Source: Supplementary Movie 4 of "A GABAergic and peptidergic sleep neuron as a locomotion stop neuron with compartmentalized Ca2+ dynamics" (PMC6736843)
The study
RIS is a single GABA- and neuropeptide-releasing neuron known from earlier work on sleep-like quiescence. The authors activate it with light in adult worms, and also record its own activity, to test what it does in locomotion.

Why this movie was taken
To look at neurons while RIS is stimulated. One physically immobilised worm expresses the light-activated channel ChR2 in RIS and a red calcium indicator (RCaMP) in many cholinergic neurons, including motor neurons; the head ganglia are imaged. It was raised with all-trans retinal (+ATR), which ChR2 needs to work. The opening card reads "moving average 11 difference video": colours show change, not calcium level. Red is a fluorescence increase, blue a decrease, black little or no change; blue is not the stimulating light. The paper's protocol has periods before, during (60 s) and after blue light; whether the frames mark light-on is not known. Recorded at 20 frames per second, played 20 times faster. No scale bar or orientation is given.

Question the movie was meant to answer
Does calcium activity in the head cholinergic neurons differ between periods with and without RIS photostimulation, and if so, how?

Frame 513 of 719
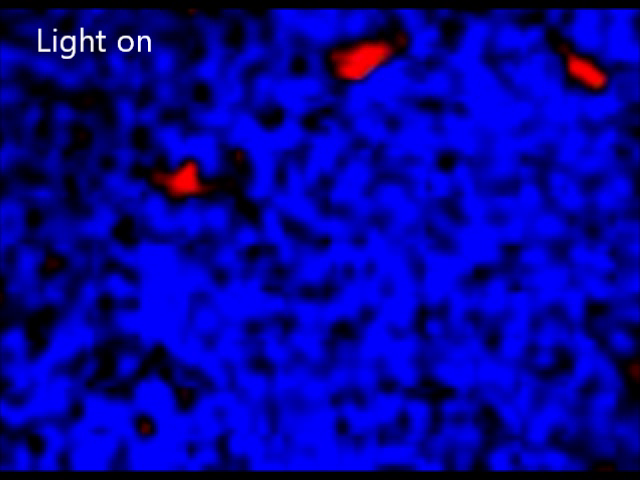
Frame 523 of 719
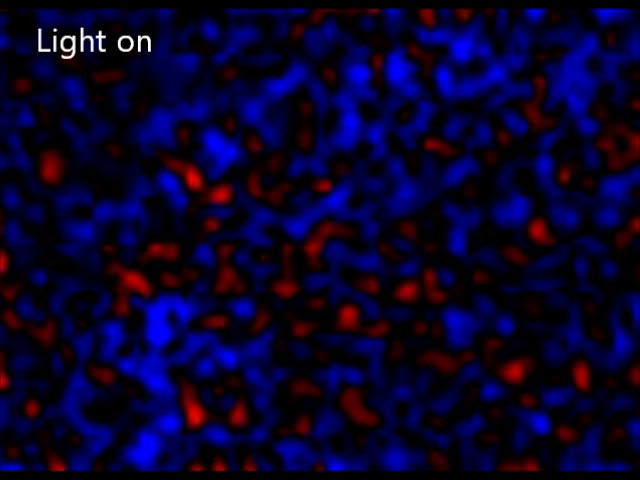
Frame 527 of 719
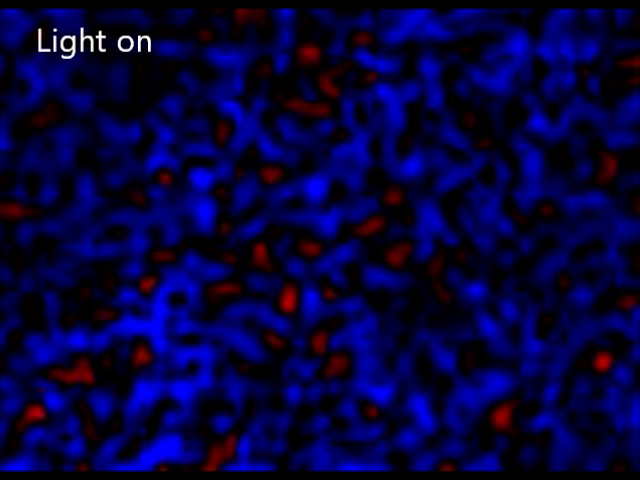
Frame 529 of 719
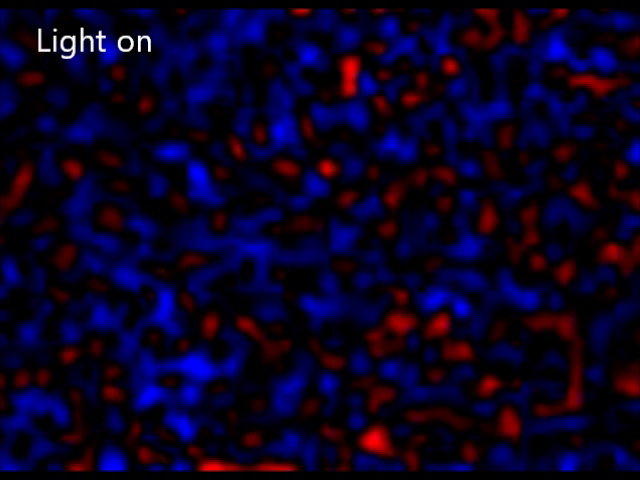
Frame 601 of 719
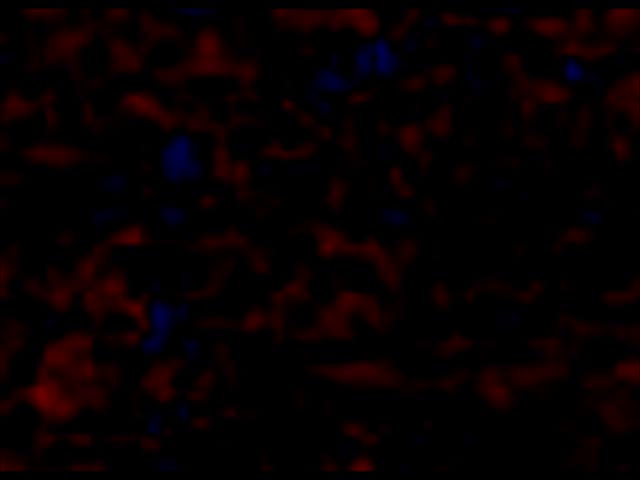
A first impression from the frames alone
Joint calcium transitions stop for the whole light period. Seen: the groups rise together repeatedly before light (for example 485-486 and 507). After the onset step, no comparable joint rise appears until after light-off, a silence several times longer than any pause between strong baseline bursts. Known: RIS releases GABA and FLP-11 into the nerve ring. Inference: RIS removes a drive shared by all groups, rather than silencing one cell class. All groups stop while still unsynchronised small changes remain, so the loss may be of coordination, of excitability, or of both. A locked steady calcium level would look the same in a difference display. Noise is higher under light, but bursts of baseline strength would still have shown.

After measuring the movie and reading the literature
Stimulating RIS halts strong joint head-neuron calcium bursts
In this one worm, four groups of head nerve cells that brightened together eight times in the minute before light showed no such strong joint burst during a minute of RIS stimulation or for about 28 seconds afterwards; the paper already plots this, apparently from the same recording.

What could not be tested comes first. No supplied movie shows these neurons without retinal or in a mutant, and there are no raw traces, so the movie cannot establish cause. It is one animal.

RIS can halt a moving worm; the question is what happens to cholinergic head neurons when it is activated. Before light, all four visible groups rise together in 8 of 45 displayed frames; in light, in 0 of 42 (p = 0.006, frames treated as independent); in the first 27 s of dark afterwards, in 0 of 21. The longest pause before light is 13 s; this silence lasts about 91 s.

Light raises noise about fourfold, so I added real bursts to every light frame. Strong bursts stood out in 42 of 42, at half size in 31-32, at quarter size in only 2. The three weak pre-light bursts would have been found in 23-37 of 42. Bursts after light are themselves about quarter size. The supported claim is therefore that strong joint bursts stop in light. In the quieter dark gap, quarter-size bursts would have shown in 17-20 of 21 frames, so that silence is firmer. Against complete silence, frame 593 has three of four groups rising, and onset frames 513-515, where three groups look red, were excluded.

Two parts of the first reading fail. The silence is not confined to light, and small unsynchronised changes are not shown to be neural: they fit noise and slight motion, without significant overall coordination. The movie also appears to sample a denser stack sparsely, so single events can be missed.

Movie 3 shows a similar arrest in muscle, with quick return.

The source paper reports the result. Fig. 3f plots it, with timing that very likely makes it the same recording, and return about 29 s after light. Fig. 3g compares 21 animals with retinal and 18 without. The strain is lite-1, which further weakens a light-avoidance explanation.

Mechanism is inference. The region includes AVA, AVE and RIM as well as motor neurons. Lost shared drive, silencing of several classes or a locked level all fit. Stops in behaviour depend on flp-11, untested here on calcium. Elsewhere RIS is said to inhibit AVE and AVA but excite PVC.

I rate the finding real and already published. Only the delayed return is undiscussed in passages I read, and it rests on one recording.

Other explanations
1. Bursts continue at reduced size, hidden by light-added noise: about 10%. For: quarter-size bursts detected in only 2/42; later bursts are that small; frame 593. Against: smooth During panel in Fig. 3f, and silence persisting in 0/21 low-noise frames after light.
2. Blue light independent of RIS: about 4%. Against: Fig. 3g no-ATR, lite-1 background, and RCaMPs reported not to photoswitch. For: no-ATR animals drift slightly upward in Fig. 3g by eye; that photophysics was not tested on jRCaMP1b, which Methods list for this strain although the movie caption says RCaMP1h.
3. Sparse sampling as the whole cause: about 2%. Same sampling gave 8/45 before light.
4. Focus or motion: about 1%; groups return in place at 643 and 709.
5. Bleaching: about 1% as main cause; explains smaller later bursts and blue bias, not a stop at onset.

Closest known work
Nearest: PMC6736843 (source, opened): same finding, assay and apparently recording. Left as new: only the delayed return, visible in Fig. 3f but not discussed in the passages read.
PMC7053779 (passages opened): says RIS inhibits AVE, AVA and other neurons, while optogenetic RIS activation excites PVC; no joint cholinergic oscillation in the passages read.
PMC4805538 (passages opened): channelrhodopsin activation immobilises worms, needs flp-11; behaviour, not cholinergic calcium.
PMC3586699 (passages opened): RCaMP with ChR2, no photoswitching, blue-light autofluorescence.
PMC7617803 (abstract only): FLP-11 acts through DMSR-1.

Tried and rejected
Complete silence in light: narrowed to strong joint bursts after quarter-size injections were found in only 2/42. First template was partly circular (built from 423 and 485); repeated with 443 and 451, same counts. Unsynchronised residual activity: not shown. Frame 593 as a joint burst: three of four groups only. Silence limited to light: rejected. Consecutive-displayed-frame differencing: rejected. Even frames: viewer returned neighbouring odd ones. Automatic label detection in Movie 3 picked up title text; light located by eye.

